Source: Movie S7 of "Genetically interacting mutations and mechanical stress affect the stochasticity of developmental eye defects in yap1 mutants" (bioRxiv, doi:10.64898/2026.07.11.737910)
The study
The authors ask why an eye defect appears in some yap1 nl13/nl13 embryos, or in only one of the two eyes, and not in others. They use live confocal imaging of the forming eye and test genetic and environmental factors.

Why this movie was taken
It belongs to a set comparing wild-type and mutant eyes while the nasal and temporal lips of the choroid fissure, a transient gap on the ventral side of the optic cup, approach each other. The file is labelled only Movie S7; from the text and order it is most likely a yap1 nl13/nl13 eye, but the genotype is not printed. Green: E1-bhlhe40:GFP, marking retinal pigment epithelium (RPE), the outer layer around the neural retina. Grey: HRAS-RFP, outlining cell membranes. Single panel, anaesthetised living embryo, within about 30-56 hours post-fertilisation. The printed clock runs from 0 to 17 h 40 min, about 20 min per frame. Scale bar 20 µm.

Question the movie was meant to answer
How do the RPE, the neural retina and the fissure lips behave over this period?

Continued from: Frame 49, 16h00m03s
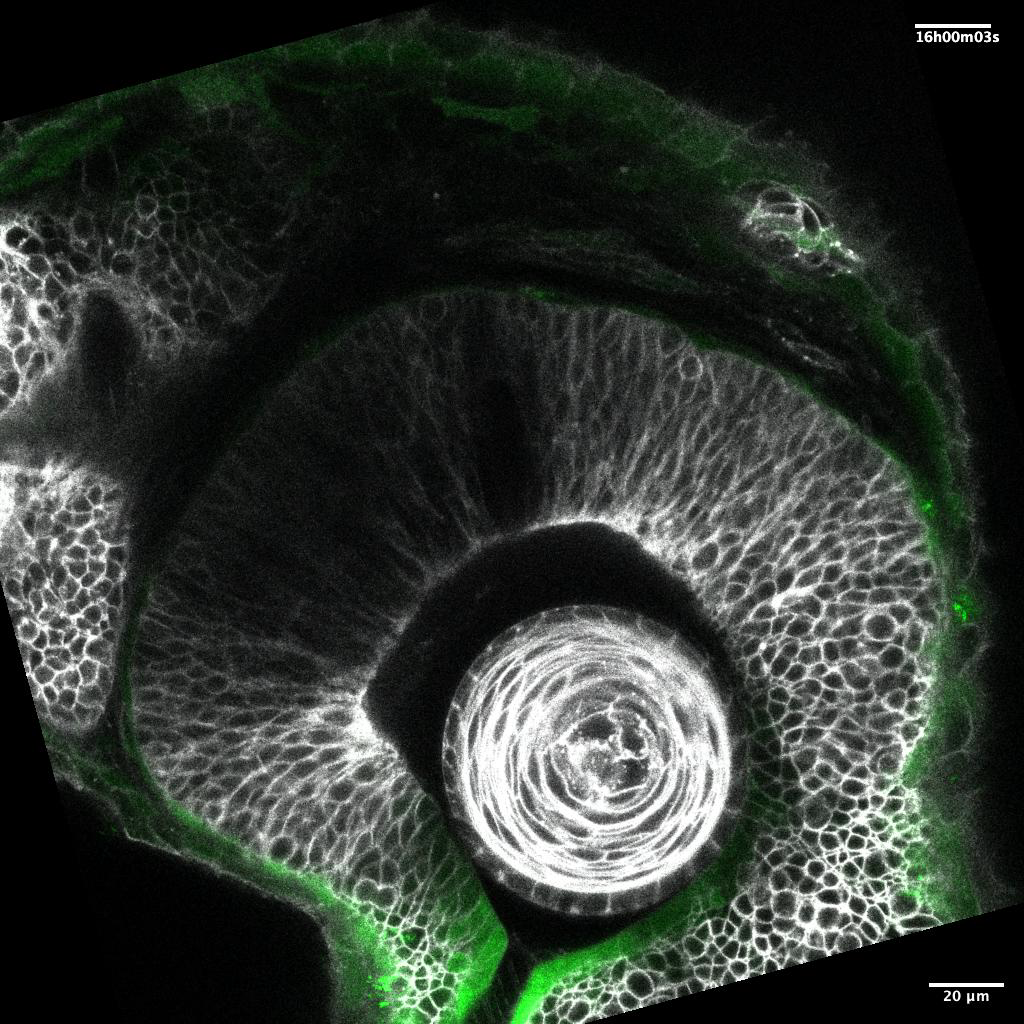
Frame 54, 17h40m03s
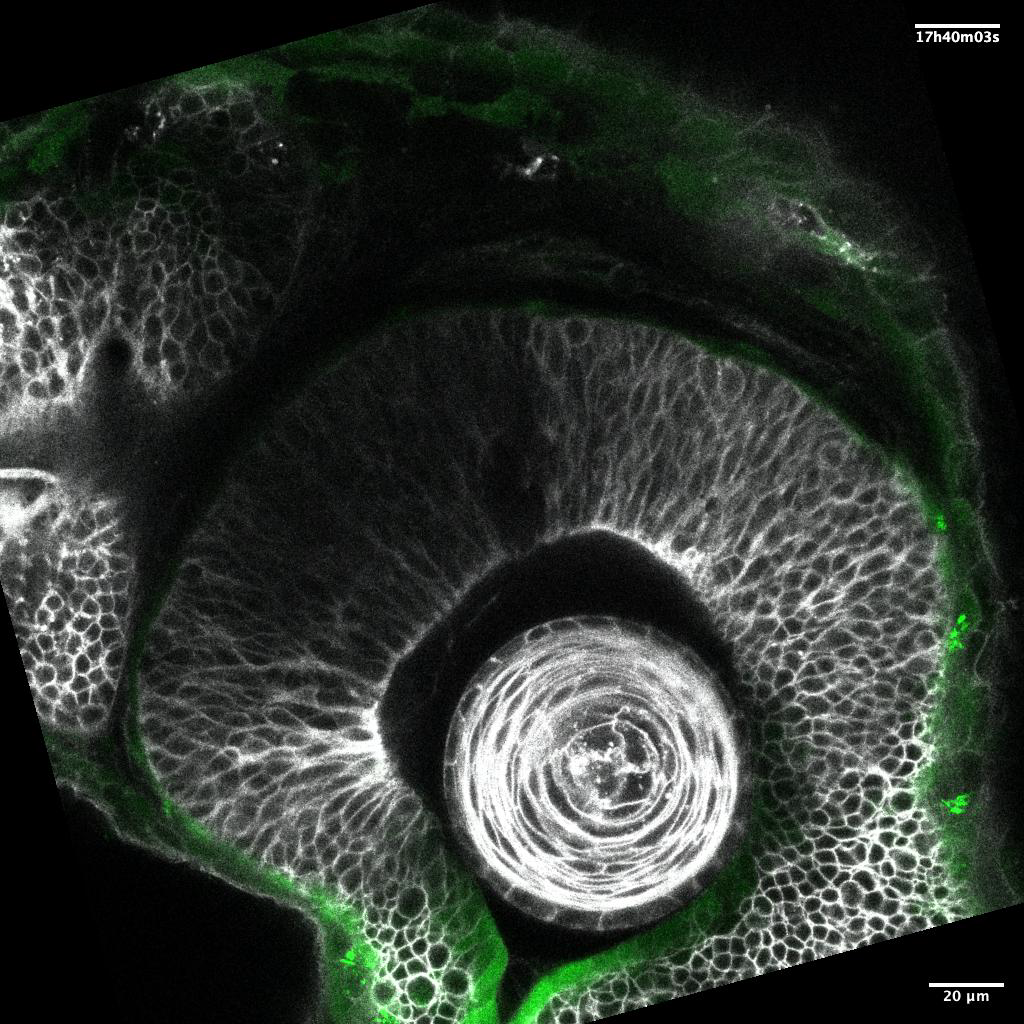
The fissure lips nearly meet at the end of the movie. Their GFP-positive faces converge ventrally from about 7 µm at 16 h to 2 µm or less from 17 h, at the limit of the field, where they appear to touch in places. Toward the lens a wedge about 8 µm wide stays open, closed off only by a thin membrane. Apposition is therefore almost reached in this plane, but the seam continues out of view and a touching edge is not proof of fusion. The streaks of probable blood cells are still visible in the wedge at 17 h and then disappear, which could mean the vessel has been pushed out of the closing slot or has left the plane.

From about 16 h 40 min, several large round cells appear in the lip nearer the head tissue. Some are probably mitotic, but their number and persistence also suggest cells cut across their long axis. Neighbouring brain tissue changes too, so plane drift may contribute to the convergence.

The cup and lens barely widen, and the retina remains unlayered. RPE is thin dorsally and irregular on the far flank, while its ventral part over the bulged lip is out of view. Bright clusters along both flanks keep changing position, as expected for mobile cells or debris. The movie cannot say whether a coloboma will persist.

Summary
The optic cup wraps a proliferating neural retina in thin RPE, while its ventral lips must meet, remodel matrix and fuse. In this eye the lips approached, separated, then nearly met, while one lip bulged out of the cup. The gap fell from about 15 µm at 0 h to 8–9 µm by 4 h 40 min and 7 µm at 6 h. It widened to 12–13 µm by 11 h 20 min, then fell to 7 µm by 16 h and to 2 µm or less at the ventral end in view from 17 h. Fusion was not shown.

During the reversal, the lip farther from the head tissue expanded ventrally until it left the field. Surface tissue beneath it thickened from about 8 to 25 µm by 7 h, and the RPE on that lip broke from an even band into ragged clumps. Elsewhere RPE stayed mostly thin. Rounded cells, probably mitotic, recurred in retina and lips. The cup widened by roughly 20% and the lens by about a third, from 64 to 86 µm. The retina remained unlayered.

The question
RPE covers most of the cup from 0 h, but from 7 h it is ragged over the bulging far lip; clumping, cell loss and oblique cutting cannot be separated there. Faint dorsal signal after 8 h coincides with dim retinal membranes, so it is probably shading. The retina grows as a pseudostratified epithelium and spreads outward ventrally. The lips approach (0–6 h), separate (6 h–11 h 20 min), then align and converge (to 17 h 40 min). In companion Movie S5, probably wild type, the lips touch by about 12 h on its clock, RPE stays smooth and no bulge forms. Movie S6, probably mutant, shows a similar ventral bulge and swollen surface, though with a more continuous RPE there. The bulge is therefore unlikely to be only tilt here. Genotypes are not printed and starting stages may differ, so linking it to yap1 loss remains probable, not shown.

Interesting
1. The bulge and ragged RPE appear together from about 7 h. A weakened RPE might fail to restrain the growing retina, or the expanding lip might tear or thin the RPE. The association is fairly certain, its direction is not. Local RPE ablation in wild-type eyes, with a cell-death reporter in mutants, would separate these.

2. A dark lumen crossed by changing streaks lies between the lips from about 12 h 20 min, probably a perfused hyaloid vessel. It may hold the lips apart, or simply be displaced as they close, as described in other zebrafish eyes (PMC5826230). Confidence is moderate. A kdrl or gata1 reporter in 3D would test this.

3. Very bright specks collect on the far flank from about 13 h and change position. They could mark arriving periocular pigment cells, or phagocytes carrying RPE debris. Confidence is moderate that they are not RPE reporter expression. Spectral imaging of GFP-negative siblings, with pigment-cell and macrophage reporters, would identify them.

